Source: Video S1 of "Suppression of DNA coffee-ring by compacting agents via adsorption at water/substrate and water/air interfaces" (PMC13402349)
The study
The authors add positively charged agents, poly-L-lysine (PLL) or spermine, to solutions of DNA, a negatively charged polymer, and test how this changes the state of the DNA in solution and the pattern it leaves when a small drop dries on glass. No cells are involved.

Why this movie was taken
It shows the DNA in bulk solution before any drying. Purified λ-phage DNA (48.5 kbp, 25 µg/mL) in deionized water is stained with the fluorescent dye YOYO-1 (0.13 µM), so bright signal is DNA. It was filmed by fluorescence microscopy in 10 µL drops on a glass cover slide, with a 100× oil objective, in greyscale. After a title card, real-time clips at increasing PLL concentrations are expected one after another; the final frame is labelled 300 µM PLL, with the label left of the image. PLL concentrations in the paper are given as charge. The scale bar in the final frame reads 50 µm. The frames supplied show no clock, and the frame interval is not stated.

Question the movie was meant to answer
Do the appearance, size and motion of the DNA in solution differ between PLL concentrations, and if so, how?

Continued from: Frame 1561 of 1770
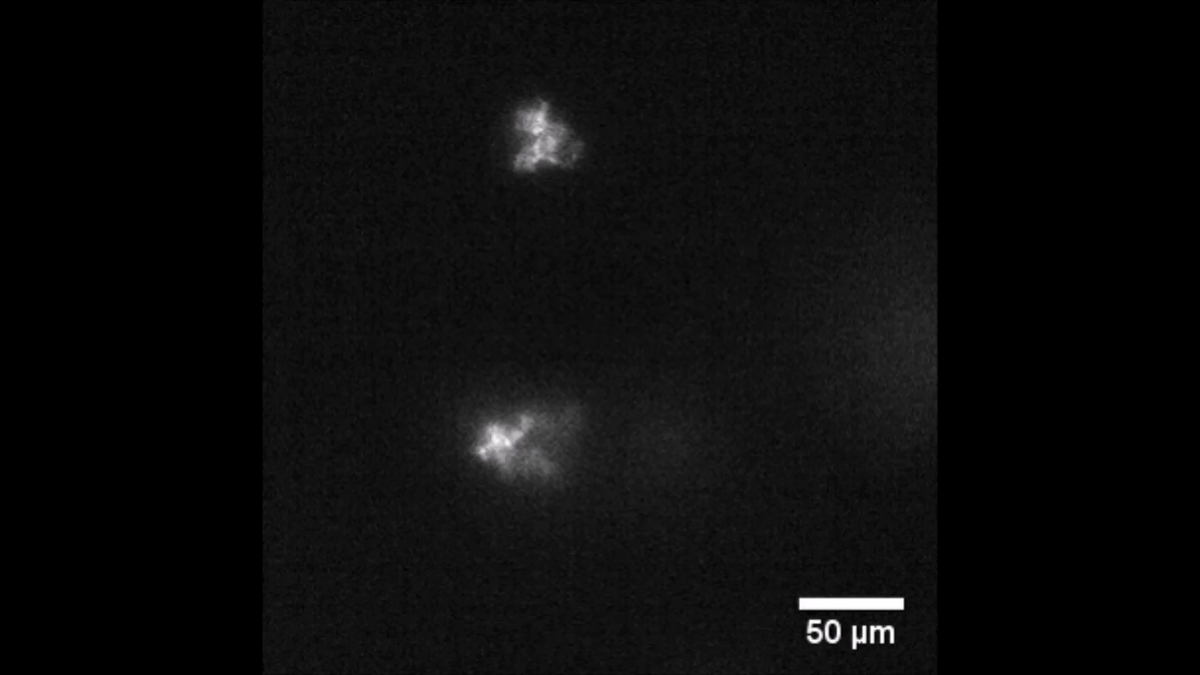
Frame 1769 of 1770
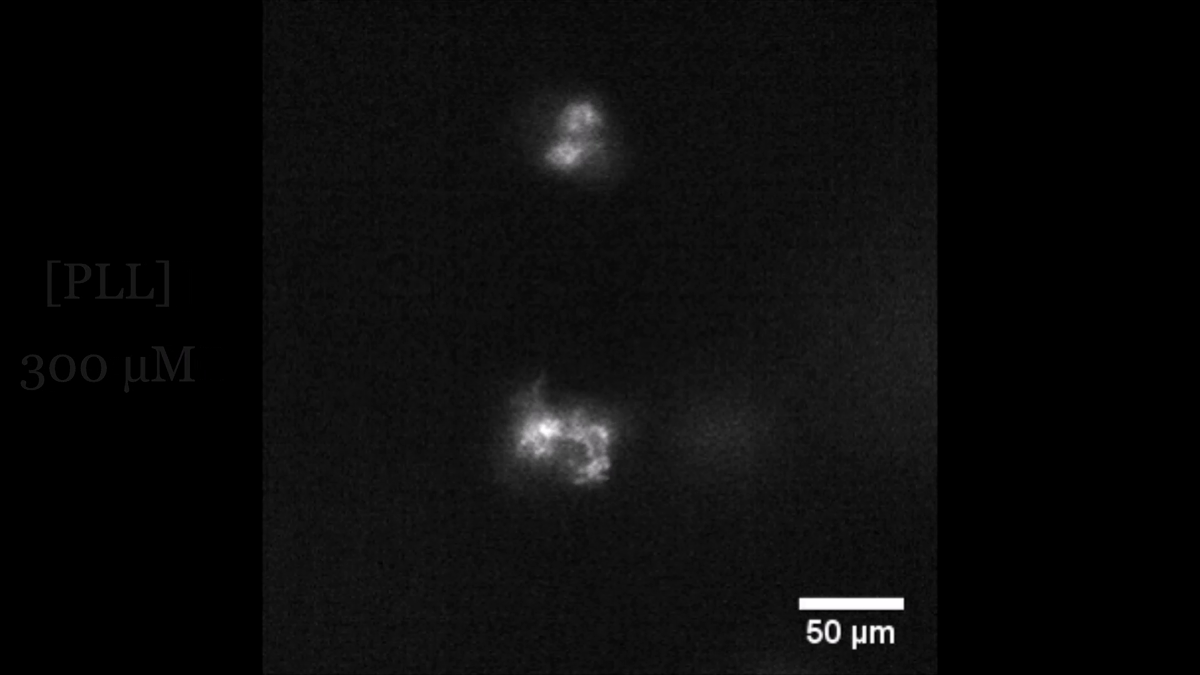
At 300 µM PLL, now confirmed by the label, DNA stays locked in large aggregates despite roughly fourfold excess positive charge, so PLL has not visibly redispersed it. Both aggregates end about 17–21 µm further the same way on the doubtful scale bar, advancing haltingly with small steps back. They step together, keeping their spacing to within a few micrometres, which suggests weak flow or stage movement, with Brownian motion small for such bulky objects.

The lower aggregate's hazy side sharpens into strands that come to outline a dark gap, while the upper one blurs on one side. Slow tumbling through focus probably explains this, though slight flexing is possible. The open texture persists without rounding, supporting a solid PLL-bridged network. No merging is visible, and almost no small free particles appear, though very dim ones could be missed.

Across the samples, DNA stays mostly in loose, fluctuating coils up to 30 µM. Small, fast particles become prominent at 50 µM and dominate near charge balance at 80 µM, and at 100 and 300 µM there are large, slow aggregates. "Compaction" therefore covers only part of the result: at high PLL, DNA also aggregates. The transitions themselves were not filmed.

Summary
Λ DNA is a long polyanion whose phosphates repel one another, keeping each chain swollen and flexible. PLL neutralizes phosphates and can bridge segments within or between chains. At 0 µM (frames 93–about 300), loose coils or small clusters reversibly gather and spread in thermal motion. This continues at 3 µM (about 301–509), 10 µM (about 511–719) and 30 µM (about 721–929), where a minority of spots stay compact. At 50 µM (about 931–1139), small, fast-moving particles become prominent beside remaining loose DNA, probably because many chains have collapsed. At 80 µM (about 1141–1349), near the estimated 76 µM phosphate, about seventy small mobile particles per view dominate. At 100 µM (about 1351–1559) and 300 µM (about 1561–1769), DNA forms ragged, multi-molecule aggregates that move slowly and do not round up, probably solid networks held by PLL bridges, with almost no small particles between them. Each concentration is a separate sample, so collapse and aggregation were not filmed. Without a clock, only frame numbers can be given.

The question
Yes, DNA's appearance, size and motion differ with PLL. Diffuse or strand-like DNA at 0–30 µM gives way to smaller spots at 50 µM, dozens of them at 80 µM, and large aggregates at 100–300 µM. Motion changes in step. At 0–30 µM, the fine DNA pattern six frames apart keeps over half of the likeness it had three frames apart; at 50–80 µM it keeps only about a fifth to a third, as small particles diffuse away. The aggregates can be followed from view to view, but much of their movement is shared, suggesting flow or stage drift. The paper's spermine movie shows the same sequence, with fast small particles at 20 µM and aggregates from 30 µM. With one field per sample, changing contrast and unknown timing, diffusion and exact thresholds can't be measured. The scale bar is probably too large: its field is too wide for a 100× objective, and in the paper's drying movie of the 100 µM mixture most aggregates appear only about 10 µm across or less.

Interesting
First, motion changes abruptly between 30 and 50 µM, when PLL charge rises from about 40% to 65% of the phosphate, although some loose DNA remains. Individual chains may collapse nearly all-or-none as PLL binds unevenly; with spermine, coils and compact globules coexist at intermediate doses (PMC7956460). I am fairly sure of the change, less of its cause, since fragments or focus could mimic a mixture. Fast tracking of dilute single molecules, checked for length and prepared with different mixing orders, would test this.

Second, aggregates persist at about fourfold charge excess. PLL bridges may trap the DNA before excess charge can redisperse it. I am confident they persist but unsure why. Measuring zeta potential, varying PLL length and mixing order, and watching longer would test trapping; adding salt or heparin would show whether the bridges are reversible.

Third, the aggregates keep branched outlines, and one shows a dark gap, suggesting particles or chains that stuck without fusing. In other work, polylysine gives solid-like precipitates with double-stranded DNA but droplets with tRNA (PMC13191486, PMC13604238). I am fairly confident of the open texture, but the solid state is inferred here. Photobleaching recovery, confocal stacks and comparison with single-stranded DNA could test whether double-helix stiffness prevents liquid droplets.

